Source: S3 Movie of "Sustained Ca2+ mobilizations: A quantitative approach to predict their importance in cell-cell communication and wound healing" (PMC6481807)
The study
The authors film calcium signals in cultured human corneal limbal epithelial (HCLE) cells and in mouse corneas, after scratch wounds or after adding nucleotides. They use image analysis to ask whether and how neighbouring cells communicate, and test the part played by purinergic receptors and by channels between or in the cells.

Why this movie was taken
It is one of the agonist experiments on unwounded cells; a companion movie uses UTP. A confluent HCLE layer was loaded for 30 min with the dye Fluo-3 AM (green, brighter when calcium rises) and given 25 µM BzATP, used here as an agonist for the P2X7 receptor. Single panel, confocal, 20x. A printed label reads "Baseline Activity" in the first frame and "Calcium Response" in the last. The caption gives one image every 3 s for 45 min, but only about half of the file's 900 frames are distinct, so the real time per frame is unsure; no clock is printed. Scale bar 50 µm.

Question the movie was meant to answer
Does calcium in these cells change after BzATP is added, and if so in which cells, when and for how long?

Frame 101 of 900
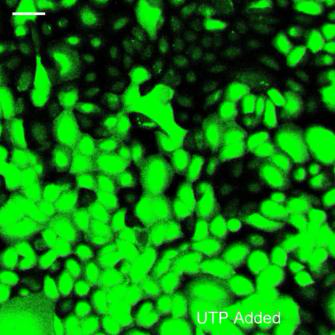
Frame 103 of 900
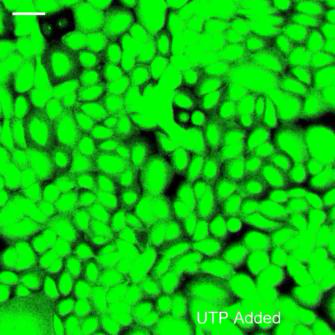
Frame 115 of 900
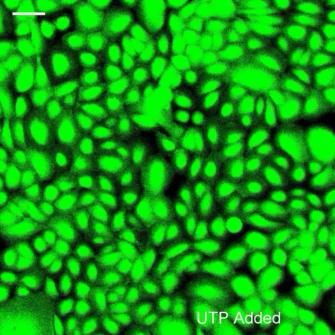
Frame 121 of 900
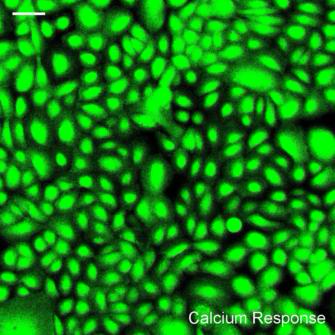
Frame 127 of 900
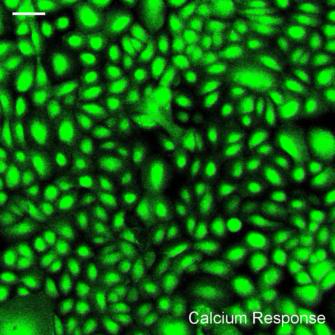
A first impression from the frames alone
Last in, first out: cells that respond late appear to leave the response early. Three separate groups are dark or only partly filled while neighbours are saturated at 101-103, and the same places are among the earliest to become dim: the pair by about 127-133, the right-centre island by about 141-154, the upper-centre patch by about 257-283. The lower sheet, which led, keeps firing to the end. One variable, such as effective agonist dose, P2Y receptor number or IP3 sensitivity, could set both latency and duration in each cell. The notes give the patch, the pair and the location effect separately; latency as a per-cell predictor of persistence would be a stronger, testable rule. The match for the island is judged by eye, and uneven agonist mixing could produce both effects without any cell difference.

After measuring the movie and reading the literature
Cells slow to respond soon fall silent
In two filmed sheets of corneal cells, each given a different nucleotide signal, cells whose calcium rose even about one image later than their neighbours' were mostly less active afterwards and seldom fired again late in the film.

What cannot be tested comes first: there is no reversed flow, dose series, repeat addition or receptor stain, so the cause stays open. The data are one field per agonist, with clipped peaks and two informative onset images under UTP.

When nucleotide reaches this corneal sheet nearly every cell floods with calcium, but not all in the same image. Three late groups were said to go dark early, and they do: 20 of their 21 cells are late and none pulses after frame 451, against 64% of 129 cells in the lower half.

The pattern runs across the sheet. Over 258 cells, onset against time above rest gives rho -0.71, and -0.46 relative to nearest neighbours. Late pulses occur in 107/150 early and 5/49 late cells; 137/160 adjacent pairs agree and 23 do not.

A correction: this file prints "UTP Added" and its companion "BzATP Added", and the time courses fit Fig 2B that way. The captions appear swapped. The companion is then a test with another agonist, and it agrees: rho -0.61 in 227 cells, late pulses in 25/37 early and 6/72 late cells, pairs 120 for, 14 against, 86 tied. There 226/227 cells are near rest by frame 131, so the later pulses are new activity. Onset has no row trend, which excludes a scan front.

'First out' needs limits. Late UTP cells do not fall through half-peak sooner (rho +0.21), and 38/49 join the second shared rise. They then lose plateau and pulses. Also 43/150 early cells have no late pulse.

The likeliest reading is a difference in responsiveness that sets both delay and staying power. Under UTP a cell's own onset predicts its persistence (weight -0.65) and its neighbours' add nothing. Under BzATP own onset counts equally (-0.62), but so does neighbours' persistence (+0.47), as expected if cells also recruit each other. Agonist delivery contributes under UTP, where onset runs up the field.

The paper does not report this in the text and figures I examined (Figs 1, 2, 5, 6). Its agonist kymographs begin ten minutes after addition, removing the latency. Its 'event probability' is read as communication; part of late activity may instead reflect differences present at the start (inference). The nearest paper opened measures latency and decay per cell for ATP in MCF10A; islet work warns that last responders are not consistent on repeat. This is a new case of a familiar idea. Deciding test: two additions, fast uniform perfusion from opposite sides, then receptor staining.

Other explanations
1) Uneven agonist arrival or dose alone (10%). For: UTP onset runs up the field; position explains R2 0.29. Against: onset explains 0.50 and both 0.55; 137/160 adjacent pairs agree; BzATP onset has no row trend (-0.05). Very local dose differences stay possible; reversed flow not run.
2) Raster timing (3%). For: the top is dark at 101. Against: relation holds in each row band and under BzATP.
3) Dye, focus or threshold artefact (5%). For: clipping, different resting drift. Against: F0 has the wrong sign; terciles, absolute and late-baseline thresholds agree.
4) Community effect: cells persist because their neighbours do (22%, mostly for BzATP). For: under BzATP neighbours' persistence has weight +0.47 (0.35 to 0.59), and the paper shows pannexin dependence there. Against: under UTP that weight is 0.06 (-0.13 to 0.25), and own onset holds in both. It can act together with intrinsic sensitivity.

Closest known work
Nearest opened: PMC5199124 (passages): ATP on MCF10A epithelial cells; measures each cell's latency, decay time and final level and derives cell states from IP3-receptor sensitivity and feedback. Same: latency and decay as signs of cell state. Differs: reports similar cells as not spatially correlated; passages read give no latency-to-persistence rule and no long pulsing phase. Left as new: the per-cell, neighbour-matched link from first delay to activity tens of minutes of movie later, in one field each of two agonists.
Others opened as passages: PMC9506623, beta-cell first responders also lead second-phase waves, but phase lag not duration is tested, and last responders are not consistent on repeat stimulation, a caution for a fixed trait. PMC8988149, glucose dose shortens activation and lengthens deactivation delay in populations. PMC6180170, liver spiking depends on stimulus and signalling capacity. PMC12373179, HEK293 interval variability. PMC9117764 and PMC10778404, later corneal work on clusters, no latency ranking seen.
Memory only, untested: hepatocyte work linking short latency with fast oscillation at higher dose.

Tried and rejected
Missing tests, cannot be run here: reversed or fast flow, dose series, repeat addition, receptor stain, unclipped fast imaging, more fields. Rejected: 'first out' as faster initial fall (rho +0.21); late cells skipping the second rise (38/49 join); raster and drift artefacts. Scratch wound as third test: inseparable from distance. S4-S7 not opened: wounds, long time-lapses or organ culture.

